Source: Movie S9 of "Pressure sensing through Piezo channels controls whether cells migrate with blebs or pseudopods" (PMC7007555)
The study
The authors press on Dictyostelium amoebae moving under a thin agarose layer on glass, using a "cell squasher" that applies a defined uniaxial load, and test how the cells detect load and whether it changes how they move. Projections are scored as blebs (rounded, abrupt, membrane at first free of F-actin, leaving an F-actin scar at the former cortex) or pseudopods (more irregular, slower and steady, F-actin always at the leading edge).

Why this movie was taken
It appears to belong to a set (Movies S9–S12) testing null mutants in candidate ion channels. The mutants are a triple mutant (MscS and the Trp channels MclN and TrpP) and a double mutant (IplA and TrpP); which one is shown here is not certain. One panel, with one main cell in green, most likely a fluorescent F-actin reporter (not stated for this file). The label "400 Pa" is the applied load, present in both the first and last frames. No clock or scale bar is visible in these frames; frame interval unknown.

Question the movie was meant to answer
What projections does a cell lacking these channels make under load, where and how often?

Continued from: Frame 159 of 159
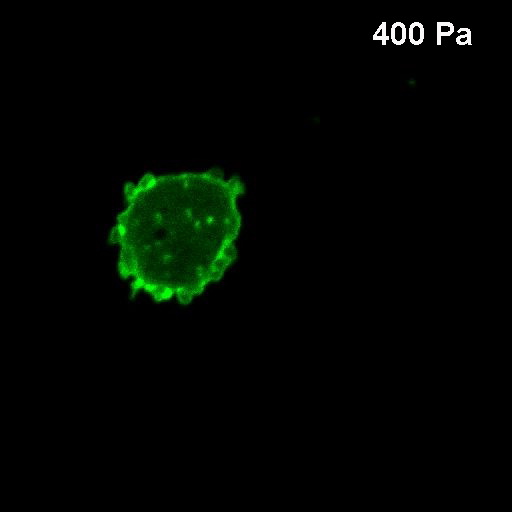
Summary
This *Dictyostelium* amoeba, presumably a channel mutant, moves its edge mainly by blebbing. Myosin II probably contracts the cortex and raises internal pressure; where membrane tears free, a lobe inflates and F-actin assembles beneath it, while the old cortex remains as a scar. Blebs already crowd one flank and both ends at frame 1. In frames 1–34 dim lobes repeatedly appear outside intact cortex and gain F-actin rims by the next distinct image; most have reached the bulk of their final size before the rim shows. Their scars later thin or condense, or the blebs shrink into dense actin. By frames 42–50 blebs build on one upper flank, and an angular, actin-filled tip creeps forward. It stalls by frame 60, regrows as a broad, ragged projection around frame 81, and narrows by frame 90. Blebbing then surrounds the cell by frame 100, concentrates along one flank by frame 141, and spreads again by frames 154–159. The cell's centre drifts about a fifth of a cell diameter by frame 90, then gives back roughly a third of that, so blebbing yields little net progress.

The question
The movie answers this partly. At 400 Pa the cell makes mostly blebs, shown best in frames 1–34 and 90–159, where rounded lobes lie outside scars and gain rims afterward. They open around the whole perimeter, and preferentially where the outline is concave. The clearest actin-driven projections come from one upper corner, around frames 50 and 81, and even these begin as dim lobes; those near frames 73 and 154 are ambiguous. The file's 159 frames hold 100 distinct images, the rest being repeats. An automated count finds about 70 new lobes, close to one per image in frames 1–34 and about two for every three images after that; this includes a few steps of the actin-driven tip. The frame interval is unknown, so this is not a rate per minute. Among the paper's other movies, Movie S11 shows a similarly blebbing cell at 400 Pa, while cells in S10 and S12, taken from no load to 400 Pa, stay polarised with mainly actin-filled fronts in the frames sampled. Load alone therefore does not make every cell in the set bleb like this. Their genotypes are not stated in the files, so they are not usable here as wild-type controls. With one cell, uncertain genotype, and no matched unloaded comparison, the movie cannot show whether the channels affect load sensing.

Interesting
1. New lobes favour concave outline: about 73% start there, against 38% expected for random sites. Many of these concavities are necks between blebs (frames 28, 100, 141), yet new lobes are not measurably closer to recent blebs than random sites are. That favours curvature over tears weakening neighbouring attachments, as reported for *Dictyostelium* in other work (PMC5532237). I am fairly sure of the preference in this cell, less of its cause. Score more cells, and image a membrane–cortex linker such as talin.

2. Some scars brighten into spots before clearing (frames 34, 50, 109, 159). Near frames 34 and 50 the scar's total F-actin barely changes, so the old network is probably gathered, perhaps by myosin. Near frames 100–106 it at least doubles, so local assembly or inflow must add to it. I am confident of the difference, unsure of the mechanism. Image myosin II with F-actin, and repeat with myosin or Arp2/3 inhibited.

3. F-actin spots inside the cell outline come and go, more prominent at frame 117 than at frame 73, with a brief ring around frame 50 and a horseshoe around frame 125. They could be endocytic sites or substrate-facing actin. I am sure they change, but not of their identity. Combine TIRF with clathrin or fluid-uptake markers, with and without load.

